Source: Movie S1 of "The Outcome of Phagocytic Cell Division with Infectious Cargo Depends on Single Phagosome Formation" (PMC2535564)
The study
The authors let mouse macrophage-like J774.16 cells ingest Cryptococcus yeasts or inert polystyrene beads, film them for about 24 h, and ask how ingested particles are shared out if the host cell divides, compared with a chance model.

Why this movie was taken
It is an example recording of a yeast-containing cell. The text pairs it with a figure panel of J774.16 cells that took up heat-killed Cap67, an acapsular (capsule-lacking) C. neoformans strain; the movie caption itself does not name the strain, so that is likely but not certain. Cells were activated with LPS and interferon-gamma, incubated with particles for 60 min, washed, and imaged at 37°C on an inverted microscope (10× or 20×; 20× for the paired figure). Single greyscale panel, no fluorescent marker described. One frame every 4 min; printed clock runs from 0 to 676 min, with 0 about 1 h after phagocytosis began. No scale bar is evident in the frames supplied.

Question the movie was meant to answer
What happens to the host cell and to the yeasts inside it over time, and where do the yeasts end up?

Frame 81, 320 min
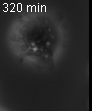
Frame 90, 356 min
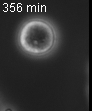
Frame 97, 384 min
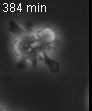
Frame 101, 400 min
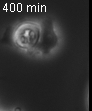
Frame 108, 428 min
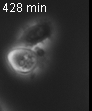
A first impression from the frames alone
The space disassembles just before mitosis and is back within minutes of division. Seen: the space collapses from about 284 min and no star remains by 344. The cell is a sphere at 356-364, and a pale space among bodies is visible again at 400 (396 in the notes). Established: several organelles fragment on entering mitosis and reassemble afterwards. Inference: a spacious phagolysosome might obey similar cell-cycle control, yet its yeasts still reach one daughter together. A second collapse without division, by 596-612, shows that collapse is not specific to mitosis, so the link may be coincidence.

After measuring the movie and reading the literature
Yeast-filled vacuole shrinks well before cell division
In the one macrophage that could be followed, the bright fluid space shared by its swallowed yeasts shrank several-fold over about 40 minutes, ending about half an hour before the cell rounded up to divide, and a lasting space was seen again only about 100 minutes after division began; whether division has anything to do with it is untested.

What is untested comes first: whether division causes this, and whether the vacuole membrane stays whole. Both need many cells and a membrane or fluid marker. The count here is one cell, one division.

The macrophage holds several yeasts around a bright star-shaped space, which the authors call a giant phagosome. The first reader saw the space vanish before division and return within minutes.

The loss is real in this cell. Lumen area was 51-105 px at 252-280 min, 24-35 px at 292-312 and 9-11 px at 320-324; a second threshold agrees. The cell stayed spread through 344 and rounded from 348-352. Yeast outlines and granules remained visible, so gross defocus is unlikely, but peak brightness also fell and some optical contribution cannot be excluded.

Two words need narrowing. 'Disassembles': at 316-328 the yeasts touch and the remaining light lies at their junctions, which looks like drainage, but fission would look similar. 'Within minutes': a small patch shows at 396-404, 20-28 min after the furrow at 376. No stable star follows until 476-480, and 50-85 px is reached at 528-568. Inside the rounded cell nothing can be measured, so a small intact compartment may persist there.

The mitotic reading has one point for it, completion 24-28 min before rounding, and several against. Shrinkage starts more than 90 min before the furrow. The space also declines without rounding, from 50-85 px at 528-568 to 15-48 px at 572-616 and 12 px at 636. Lysosomes enlarge in mitotic U2OS cells. None of the three other movies has a comparable vacuole, so no repeat or control is available.

Ordinary vacuole resolution is enough as a kind of explanation: macrophage macropinosomes shrink to a fifth of their volume in 15 min. It is not shown here.

The source paper prints this cell. Figure 2A shows the star shrinking and absent at 324-348, with arrows only for giant phagosome formation and division. Figures 1, 3, 4 and 5 do not address it. The text says the integrity of the giant phagosome was maintained; the visible lumen was not, though the membrane is unseen and the yeasts travel together.

Verdict: observation partly confirmed; real lumen shrinkage likely (0.75), cell-cycle timing weakly supported (0.15). What is new is one measured time course of a familiar kind of change.

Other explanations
(1) Fission into tight compartments, later refusion: about 0.25 (inside the 0.75). For: bright dots spread out at 324-344; no stable star at 408-472. Against: yeasts still touch with shared nodes at 316-328. Not testable without a membrane marker. 
(2) Optical loss through flattening or focus: about 0.15. For: the cell darkens and peak brightness drops at 316-344. Against: the lumen outline narrows while contrast stays 3.5-4.3 at 288-312; fine detail is visible. Optics does make 348-372 unreadable and may explain 408-472, although compartments stay visible through rounding in S2. 
(3) Cell-cycle-controlled disassembly, the first reader's idea: about 0.15 as the cause of timing (not exclusive of the others). For: loss is complete 24-28 min before rounding, 1 of 1 division. Against: shrinkage starts 92-96 min before the furrow; durable return is about 100 min after it; a decline occurs without rounding; U2OS lysosomes become larger in mitosis. 
(4) Phagosome permeabilisation (PMC2920849): about 0.07. Not testable without dextran; actin flashing was much rarer with heat-killed yeasts, and leakage need not abolish the visible space. 
(5) Extrusion: about 0.03. No yeasts are seen leaving before division. It cannot be dismissed because the yeasts are heat-killed: the source lists extrusion in 56% of loaded daughters after all-or-none division with HK Cap67 (Table 2), while PMC2920849 says expulsion never occurs with heat-killed yeasts.

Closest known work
Nearest opened: PMC2535564 (source): same cell, frames printed, giant phagosome passes to one daughter; lumen size not described. It also cites older Coxiella work in which one large phagosome goes to one daughter (those papers not opened). 
PMC9203271 (opened, passages): macrophage macropinosomes shrink to 20% volume in 15 min by ion loss, channel also on phagosomes; same kind of vacuole shrinkage, no yeast vacuole or mitosis in passages read. 
PMC8909281 (opened, passages): lysosomes enlarge and become less acidic in mitosis of U2OS cells; opposite direction, different organelle and cell. 
PMC2920849 (opened, passages): cryptococcal phagosomes permeabilise and show actin flashes; no division-linked shrinkage in passages read. 
PMC3279510 (opened, passages): Leishmania vacuoles split or fuse and remodel; no host mitosis in passages read. 
PMC9630563 and PMC4679863 (abstracts only): macropinosome resolution; Golgi fragmentation at mitosis. 
LEFT AS NEW: only the measured time course, in one cell, of a multi-yeast phagosome lumen shrinking before division and reappearing after. Ten searches returned no report of that timing.

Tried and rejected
A whole-cell top-hat measure captured bright cytoplasm and rim in rounded cells. The local-median threshold fails in dense rounded daughters and in isolated frames (5.7 px at 232 min despite an obvious star). Half-maximum contours after 528 min first caught an intercellular gap, were partly corrected and then re-measured with drawn contours. S2-S4 were examined as repeats and hold no comparable vacuole. Repeated frames were ruled out.

